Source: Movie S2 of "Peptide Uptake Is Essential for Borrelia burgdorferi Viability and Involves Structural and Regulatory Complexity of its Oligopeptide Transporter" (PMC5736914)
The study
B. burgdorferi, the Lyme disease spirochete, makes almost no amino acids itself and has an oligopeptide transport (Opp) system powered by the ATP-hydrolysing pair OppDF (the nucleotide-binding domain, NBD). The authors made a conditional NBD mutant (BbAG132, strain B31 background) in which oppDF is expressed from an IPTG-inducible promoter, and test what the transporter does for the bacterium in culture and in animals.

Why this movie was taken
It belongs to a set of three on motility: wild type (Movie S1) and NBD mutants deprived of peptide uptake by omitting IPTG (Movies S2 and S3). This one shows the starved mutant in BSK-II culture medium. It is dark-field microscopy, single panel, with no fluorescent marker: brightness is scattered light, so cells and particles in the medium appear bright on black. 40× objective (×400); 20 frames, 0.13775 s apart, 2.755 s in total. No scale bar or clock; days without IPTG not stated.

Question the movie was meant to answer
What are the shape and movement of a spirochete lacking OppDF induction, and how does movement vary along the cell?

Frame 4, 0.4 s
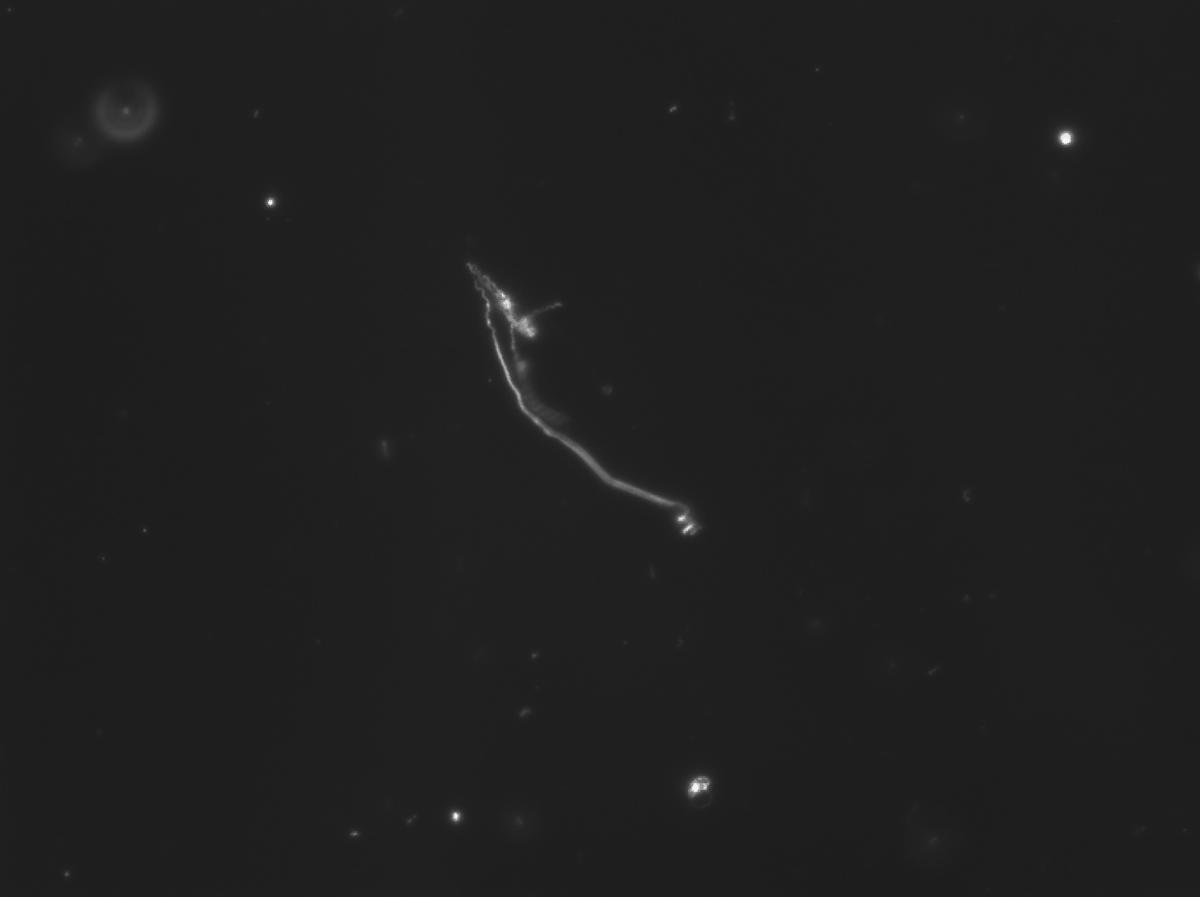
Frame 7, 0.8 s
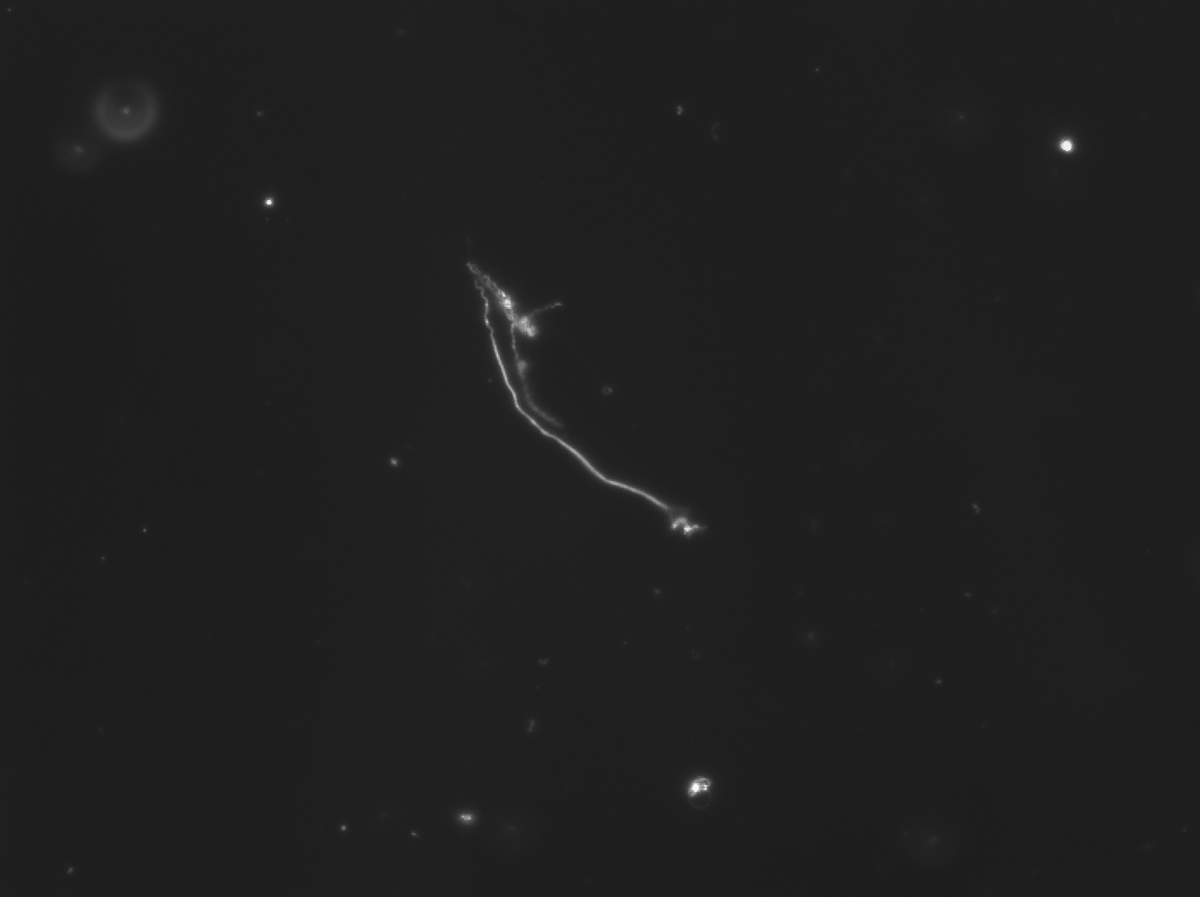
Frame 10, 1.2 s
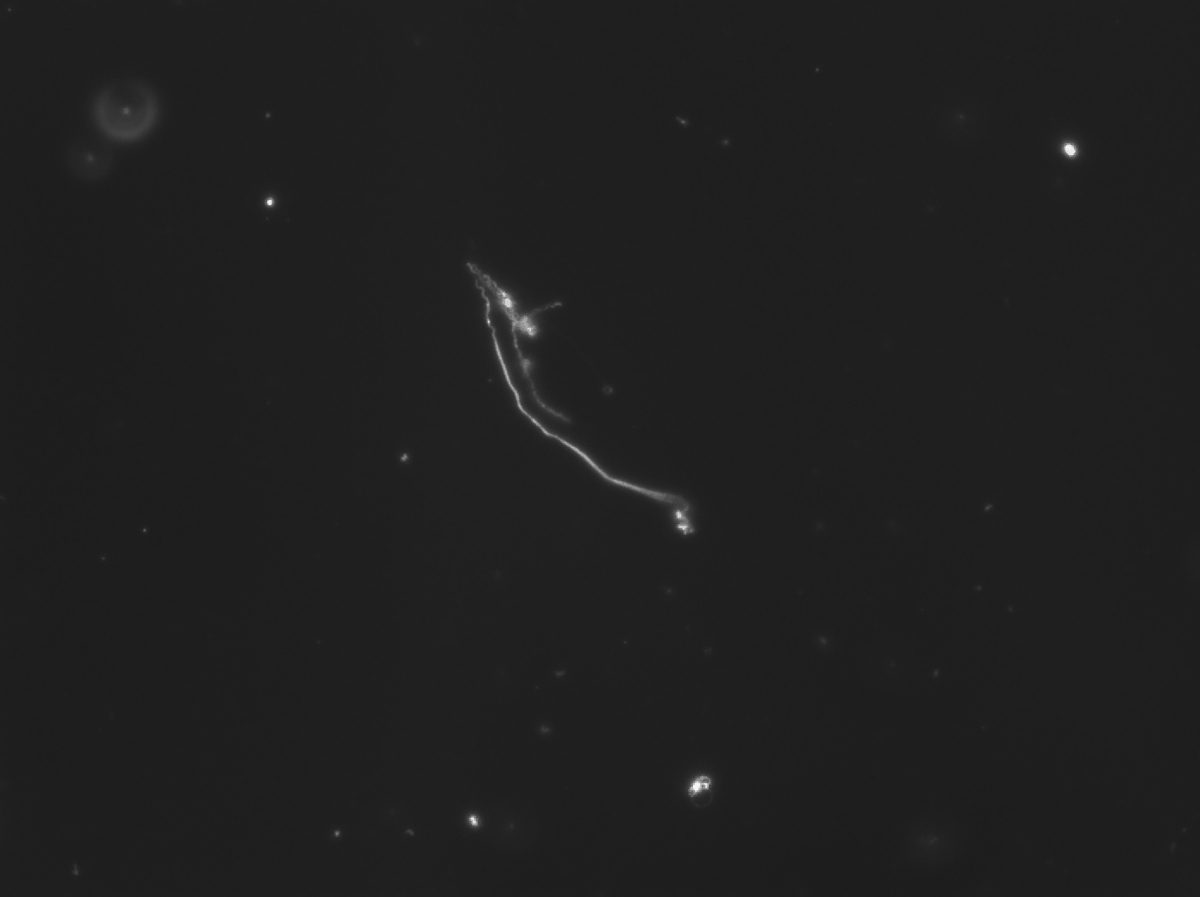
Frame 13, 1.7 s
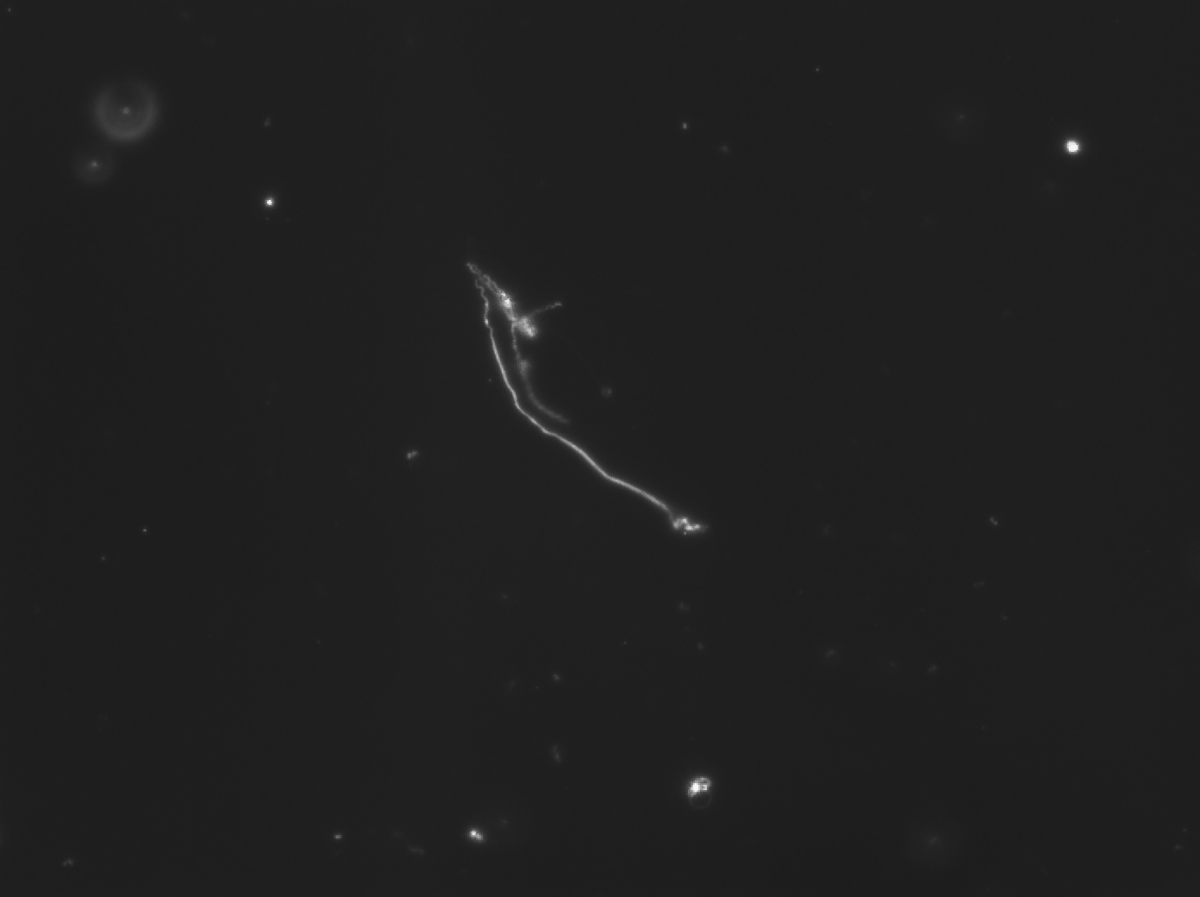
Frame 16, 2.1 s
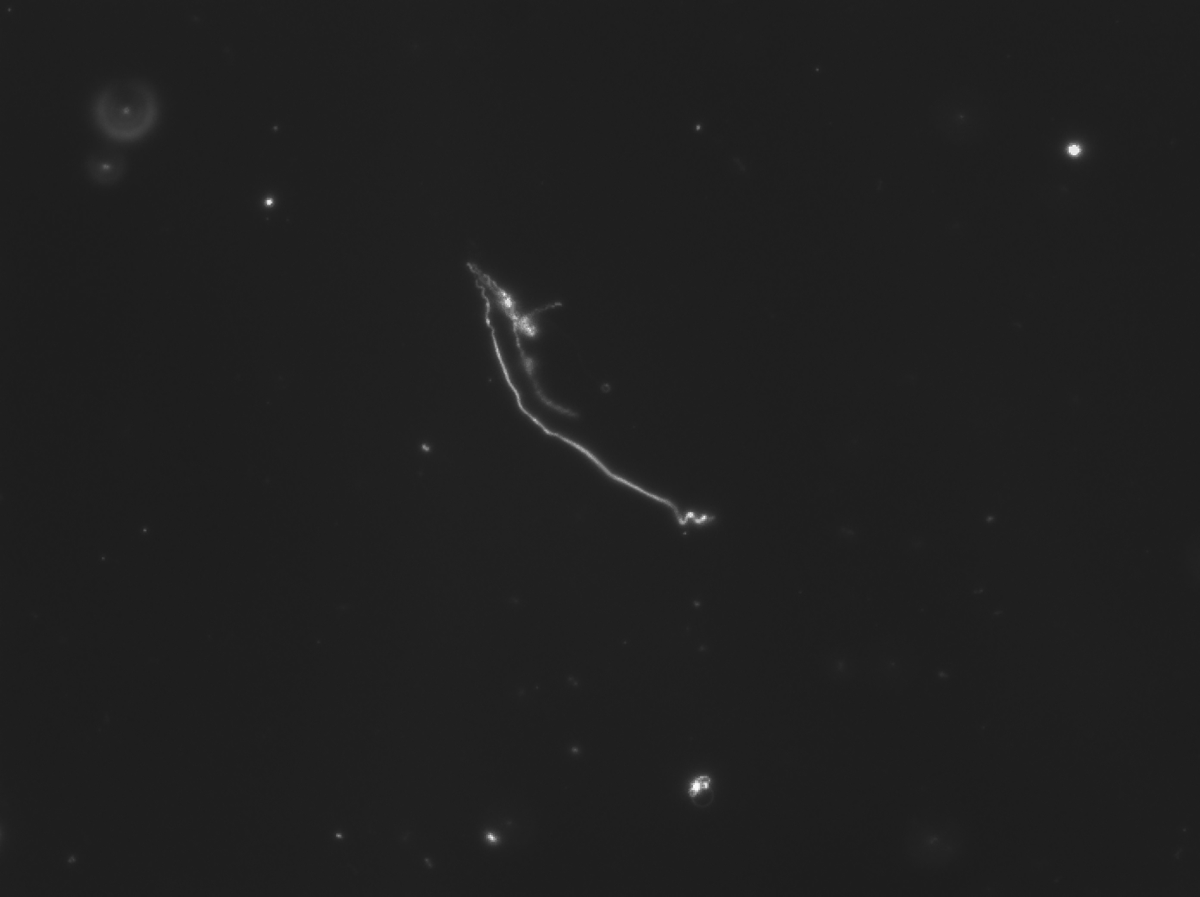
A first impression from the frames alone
Tightly waved pole joins a smooth cylinder abruptly. The frames show a short, bright, finely zigzagged terminal stretch (clearest at 1.4, 2.1, 2.5 and 2.6 s) that meets an almost unwaved cylinder at one fine neck, with no gradual transition. The notes put its bend spacing at about two-thirds of the wild-type wave. Flagella are known to impose the wave shape, and isolated Borrelia flagella are known to be more tightly coiled than the cell wave because the cylinder resists them. My inference is that the cylinder is locally softer, or flagella are locally crowded, so this pole relaxes toward the flagella's own shape. Flagella too short to reach the middle would leave it smooth. This differs from simple loss of motility, because the pole is over-bent, not straightened.

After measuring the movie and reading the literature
Tightly waved tip on a starved Lyme spirochete
In one Lyme spirochete starved of peptides, a short moving tip is bent into waves roughly a third closer together than in the one normal cell filmed, while the long body behind it is almost smooth; why the waves tighten cannot be told from this film.

The cause of this zigzag cannot be tested on these films, and the spacing result rests on one cell. A Borrelia cell is waved because flagella wrap inside its envelope; without them the body straightens (established). The first reader saw a starved mutant whose smooth body ends in a short zigzag and proposed that the cylinder there is softer or its flagella crowded.

The zigzag is real. In 20 of 20 frames the free pole is a bright, sharply bent stretch about 30 px long. Bends on one side are 13.9 ± 0.9 px apart, against 23.3 ± 1.9 px in one wild-type cell and 21.8 ± 2.6 px on the pole of one other starved cell. The ratio is 0.60, or about 0.67 against the automatic wild-type value. These spacings were read by eye. An automatic pitch scattered from 14 to 36 px on this short pole, with three of ten frames at or above 20.9 px, so it does not confirm the ratio. The wild-type tip also tightens briefly, to about 10-11 px, a bend left out of its average.

Two artefacts were tested. A fast wave can blur the wild-type cell into a rod, but this shaft is only 4-5 px wide, against 5-10 px there. Tilt could squeeze the bends, but their spacing stays at 14-16 px at both ends of a swing of about 90°. The join is less abrupt than described, curving in over about one wave.

It appears in 0 of 2 other movies, though neither shows another flat-middle cell. The anchored pole of the same cell may also be tight (three spacings, in a clump).

The broad pattern is in the paper: central flattening, motile poles, waves failing toward the centre, sections without flagella. Its Fig 5D starved cell does not have obviously over-bent ends. Only the shorter polar spacing is left as new, and it was not found in the passages read.

Flagella acting only at the poles are likely, but that predicts a smooth middle, not a tighter pole. Load on a driven pole, local softness or crowding, cell variation, and a small attached cell all remain. Bend depth does not separate them: traced values overlap wild type. A short-flagella mutant paper and an elastic-shape paper could not be opened.

The next step is to measure polar bend spacing in many free starved cells with and without a smooth middle, then image flagella by tomography in the tight ones.

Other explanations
For the tight spacing (with loading at about 30%):
Softer cylinder or crowded flagella, relaxing toward the flagellum's own shape (the reader's idea), about 25%. For: spacing moves toward the tighter coil of isolated flagella (recalled, not opened); both poles look tight; collar mutants show short, misoriented polar flagella are possible. Against: isolated flagella are recalled as narrow helices, so amplitude might be expected to fall; traced bends near the neck are 3.1-4.8 px, about as deep as wild type's 1.0-5.4 px, while the next bends are smaller (1.4-2.6 px). One frame read by eye gives about 8 px, not compared like for like. So amplitude does not decide. Stiffness and flagellar number unmeasured.
Ordinary variation between cells or motile states, about 25%. For: one cell per movie, and the wild-type tip briefly tightens. Against: tight in all 9 frames measured by eye.
Separate short cell or debris on the tip, about 10%. For: the other end carries attached material. Against: continuous neck in frames 5, 16, 19, 20; contour only about a third of the wild-type cell.
Projection or a 3D coil, about 10%. For: bright blobs on one side suggest segments along the line of sight. Against: similar spacing at both swing extremes.
Separately, motion blur hiding a shaft wave: below 5%, excluded by shaft width.

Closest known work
Nearest: PMC5736914 (source, opened in passages): same smooth middle with motile poles. What is left as new is only the shorter bend spacing at the pole, in 1 cell.
PMC7225975 (review, opened in passages): cell shape results from mechanical interaction of cell body and flagella, and loss of flagella straightens the whole cell; no local tightening in passages read.
PMC8609358 (opened in passages): collar mutants with fewer, shorter, misoriented flagella and rod-shaped cells; no tight-waved pole in passages read.
PMC11750108 (opened in passages): summarises collar-mutant phenotypes.
PMC11607428 (opened in passages): flgV loss gives fewer, shorter filaments and longer, conjoined cells; no polar spacing found.
PMC13712777 (opened in passages): flhG loss gives elongated rods and short spiral cells; no mixed cell in passages read.
Not available: PMC4436065 (fliH/fliI, short flagella) and PMC2711401 (an id guessed for an elastic-shape paper). The most relevant leads are untested, so absence from print is not established.

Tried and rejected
First centre-line tracer cut corners and sat off the cell: discarded. The ridge tracer still misses bends and underestimates amplitude; used for contour, shaft smoothness and rough depth only. Row-centroid Fourier pitch was steady on wild type (19.0-23.5 px) but scattered on the pole (14.1-35.9 px), so the spacing rests mainly on eye-read landmarks. Micrometres avoided: no scale bar. Rotation rate not estimated: pole angle changes too much between frames. Blur as the cause of the smooth shaft rejected by width. My earlier suggestion that the pole bends more deeply than wild type is withdrawn: traced depths overlap.

